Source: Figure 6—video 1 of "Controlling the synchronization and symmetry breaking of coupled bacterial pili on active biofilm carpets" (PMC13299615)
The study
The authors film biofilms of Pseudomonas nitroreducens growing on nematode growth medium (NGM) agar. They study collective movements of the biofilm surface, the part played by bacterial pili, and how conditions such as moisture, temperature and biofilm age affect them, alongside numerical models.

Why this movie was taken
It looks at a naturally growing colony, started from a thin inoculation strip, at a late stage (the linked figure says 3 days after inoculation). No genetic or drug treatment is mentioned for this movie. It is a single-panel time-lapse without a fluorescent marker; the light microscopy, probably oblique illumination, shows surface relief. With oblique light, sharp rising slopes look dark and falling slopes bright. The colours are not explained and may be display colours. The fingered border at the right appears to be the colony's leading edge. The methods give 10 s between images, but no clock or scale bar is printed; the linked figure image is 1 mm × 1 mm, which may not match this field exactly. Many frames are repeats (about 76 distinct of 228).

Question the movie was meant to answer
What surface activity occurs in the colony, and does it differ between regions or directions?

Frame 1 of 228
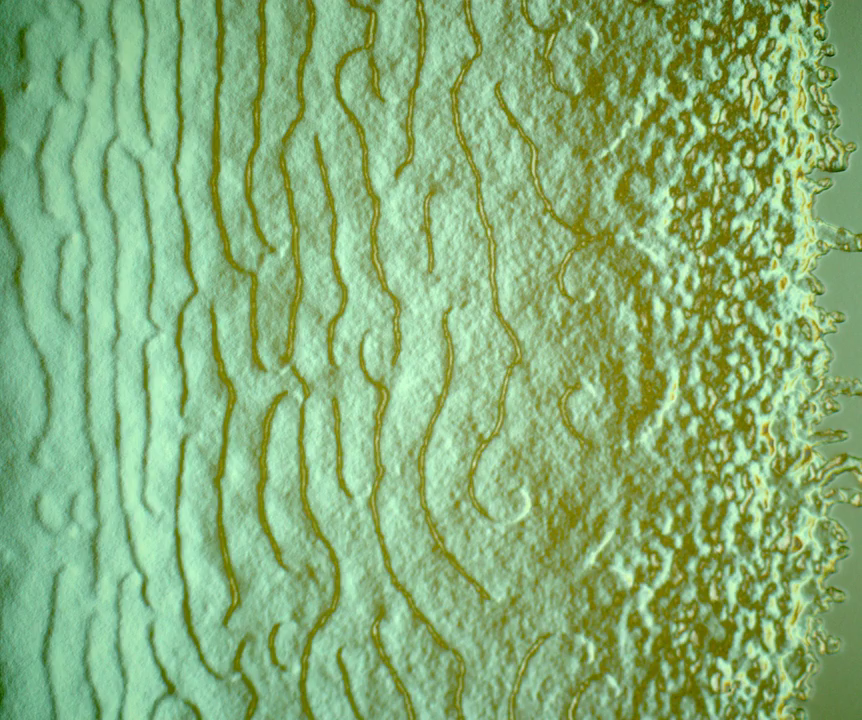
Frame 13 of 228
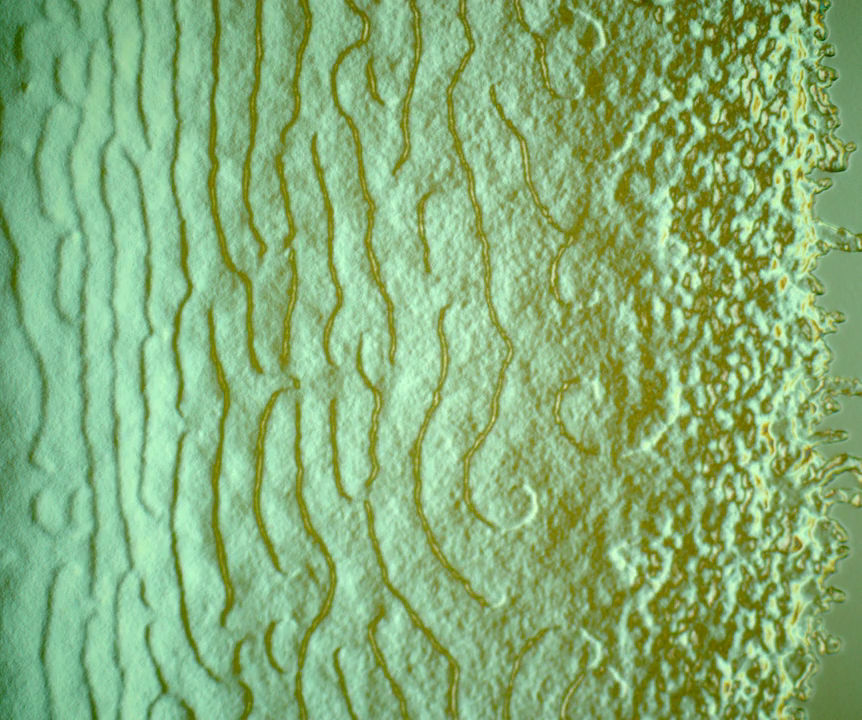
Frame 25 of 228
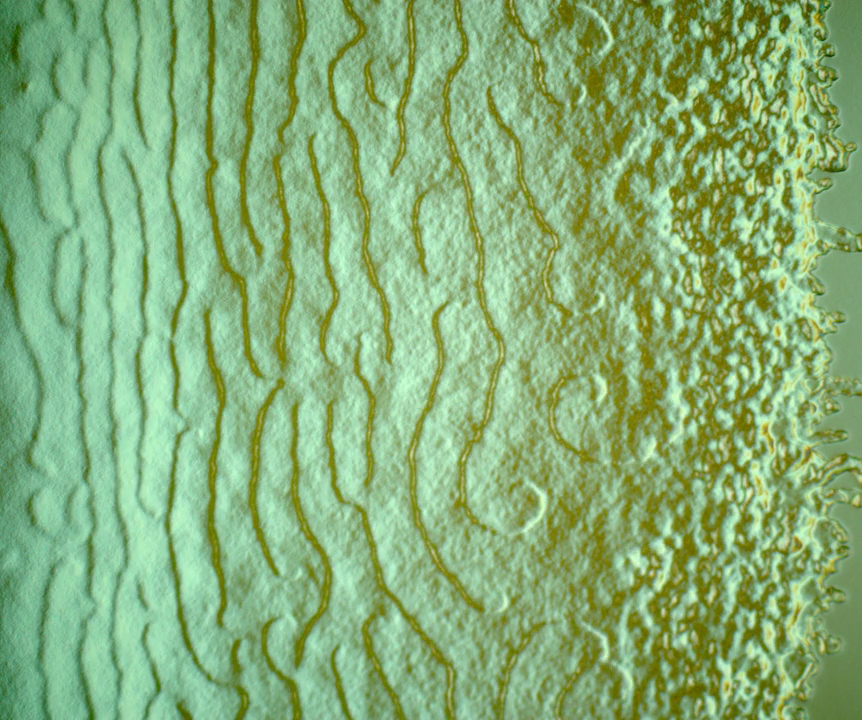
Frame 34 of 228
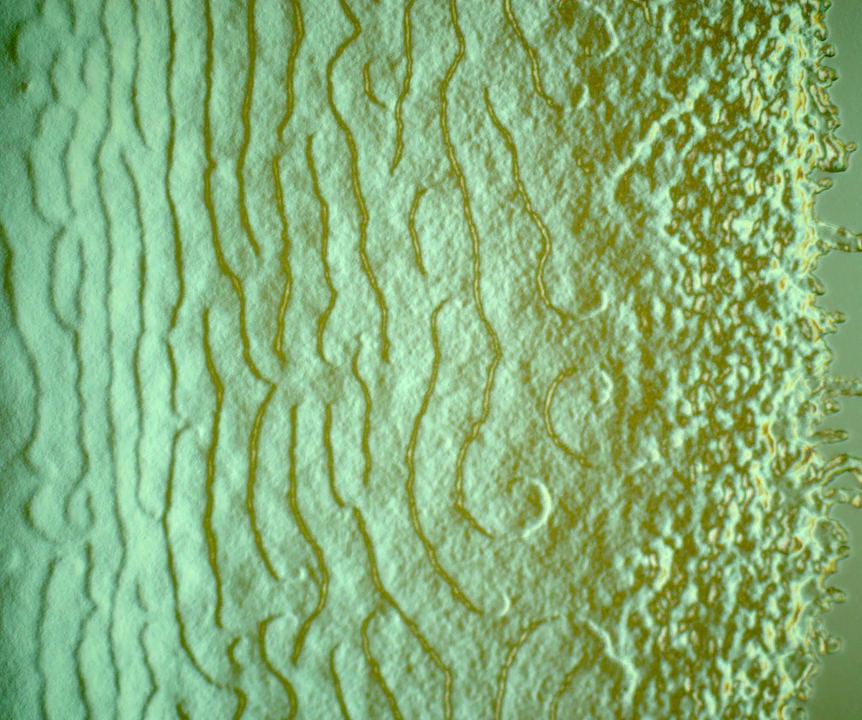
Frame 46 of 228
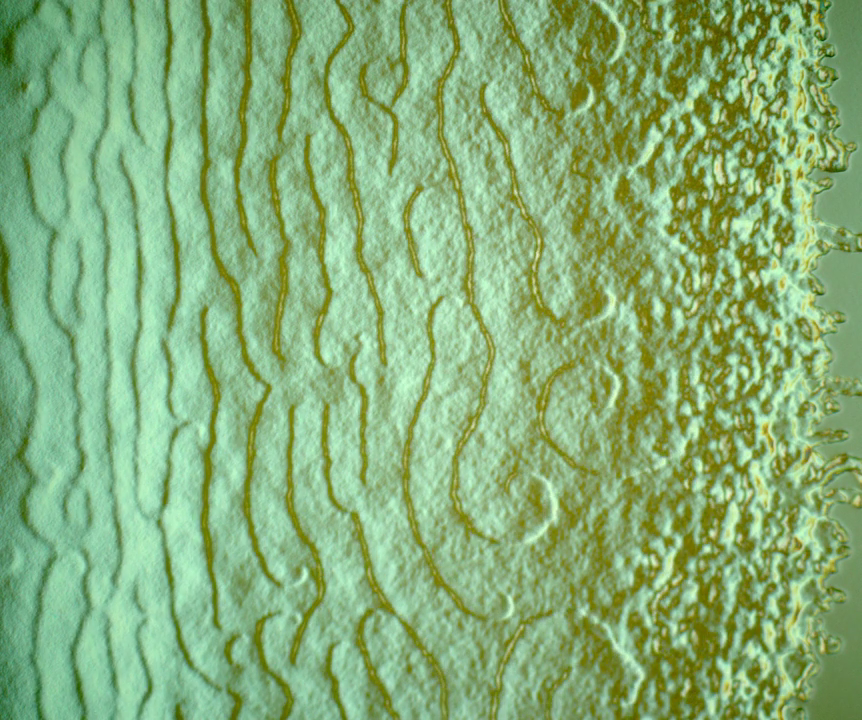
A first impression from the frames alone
The fast sources beside the belt do not entrain the slower interior, so local clocks may set the wave pattern. Seen: arrangements recur after about 42-43 distinct images beside the belt (1 to 127-130, 79 to 205, 34 to 163), about 7 min at 10 s each. Recurrence takes longer inward, up to about 10.5 min in the deepest zone, where fronts are slower and closer together. Established: a rotating spiral that fully drives a uniform excitable sheet imposes one period along its path. Inference: the interior keeps its own slower clock, so either fronts accumulate and crowd, or some are lost at free ends. Waves would then run from fast to slow cells as partly independent phase waves, with the spirals as defects in the pattern rather than its masters.

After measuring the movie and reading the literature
The slower colony interior keeps its own rhythm
In this bacterial film the surface waves repeat about every 7 minutes near the edge but about every 11 minutes deep inside (at the stated 10 s per image), so the interior does not follow the edge's rhythm; the paper already plots such a slowing and attributes the wave direction to it.

The key test is absent: no movie isolates the interior from the edge, so a local clock is inferred, not shown. In the main movie itself, fronts do not measurably pile up.

What is seen is solid. Fronts start beside the rough, fingered edge and travel inward. After collapsing repeats to 76 distinct images, with drift of 0.3 px or less, the pattern recurs after 41-42 images beside the belt, lengthening smoothly to about 65 in the deepest strip, or 6.8 to 10.8 min at 10 s. Passage intervals, spacing over speed, and block recurrence agree. The deepest strip rests on one repeat.

The ramp is present in 3 of 3 natural colonies: 8.6 to 9.8 frames in Fig 1 video 1 and about 12 to 16 in Fig 1 video 2. It also appears in the authors' imposed-gradient simulation.

If the interior simply relayed the edge's fronts at fixed speeds, both would share one period. They do not. The surplus fronts must crowd or be lost. In the main movie 0.3-0.5 extra fronts per row are expected and 0.08-0.19 measured, with scatter; front ends visibly break and rejoin. The longer Fig 1 video 1 favours crowding: fronts per row rise from 11.3 to 14.6, or +4.0 by winding, against +3.1 predicted, while interior periods stay fixed. Fig 1 video 2 gives +1.8 by winding but only +1.2 by counting, against about +2.0. So crowding is seen in 2 of 3 colonies, with approximate agreement.

Local clocks explain this best, but a relay through a steadily slowing film remains possible, and Fig 1 video 2 does slow by 0.5-0.8 frame. That the spirals are mere bystanders is untested.

Most of this is already the paper's conclusion. Fig 6b plots period rising inward, Fig 6c,d models it as an intrinsic frequency gradient, and Fig 7 reports reversal of the waves with temperature, though I could not confirm that in its movie. The front bookkeeping was not found in the text read. The movie's periods also disagree with Fig 6b's 3-4.35 min, unexplained. Phase waves down a frequency gradient are well known in the intestine. This is a sound observation largely reported by its authors, with a modest unreported addition.

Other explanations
1) Relay in an excitable sheet with fixed local speeds. For: spirals and sharp fronts. Against: it would give one mean period along the path (established knowledge); 3 of 3 colonies do not. About 5%. 2) Relay in a sheet that is itself slowing (drying, ageing), so each front takes longer than the last. For: it lengthens downstream intervals and crowds fronts without local clocks; Fig 1 video 2 lengthens by 0.5-0.8 frame in all six rings between halves. Against: in Fig 1 video 1 the periods at x=0-280 stay fixed while fronts crowd by about 30%. Not excluded; about 20%. 3) Beats dropped where recovery is slow (conduction block). For: free ends exist and the main movie shows no resolved accumulation. Against: intervals form a smooth ramp without doubled intervals or steps, though the main movie allows at most two passages per pixel, so alternating intervals could be missed. About 5% as the main cause; possible locally. 4) Artefact of repeated frames, drift, censoring or lighting: distinct images only, drift 0.3 px or less and agreeing estimators. Under 1%.

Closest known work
PMC13299615 (source, opened) is nearest: same period gradient, intrinsic-frequency explanation, fast-to-slow direction and temperature reversal. What is left as new is only the front bookkeeping: crowding near the rate set by the period difference, in 2 of 3 colonies. PMC7494877 (opened at matching passages): intestinal phase waves down an intrinsic-frequency gradient, with frequency steps and waves ending as dislocations; same principle, but steps and loss rather than a smooth ramp and crowding. PMC4740389 (opened at matching passages): oscillator-chain model in which weak coupling gives a smooth ramp following the natural gradient and stronger coupling gives entrainment; cites gut clamping lowering downstream frequency, like the proposed cut test. PMC6769302 (abstract only): clock-period gradient in the presomitic mesoderm. PMC4199486 (abstract only): expression waves from a frequency gradient. Liu et al. 2024a, cited by the source for P. aeruginosa spiral waves, was not found by search and not read.

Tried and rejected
Period from passage counts was biased by missed fronts (52-126 images, above the measured intervals) and dropped. Row-wise phase unwrapping of the main movie was too noisy. The main-movie front budget lacks power: 76 images, expected effect about half a front or less per row. Fig 7 video 3 autocorrelation was inconclusive. The front-count rise in Fig 1 video 1 was checked against contrast and four thresholds; it survived, though smaller at the strictest (+2.1). The simulation's count rise (12.7 to 19.9) was not used as a matched control, because its periods drift and defects are abundant. Not run: cut or barrier, and long recording of the same colony (no such movie listed).

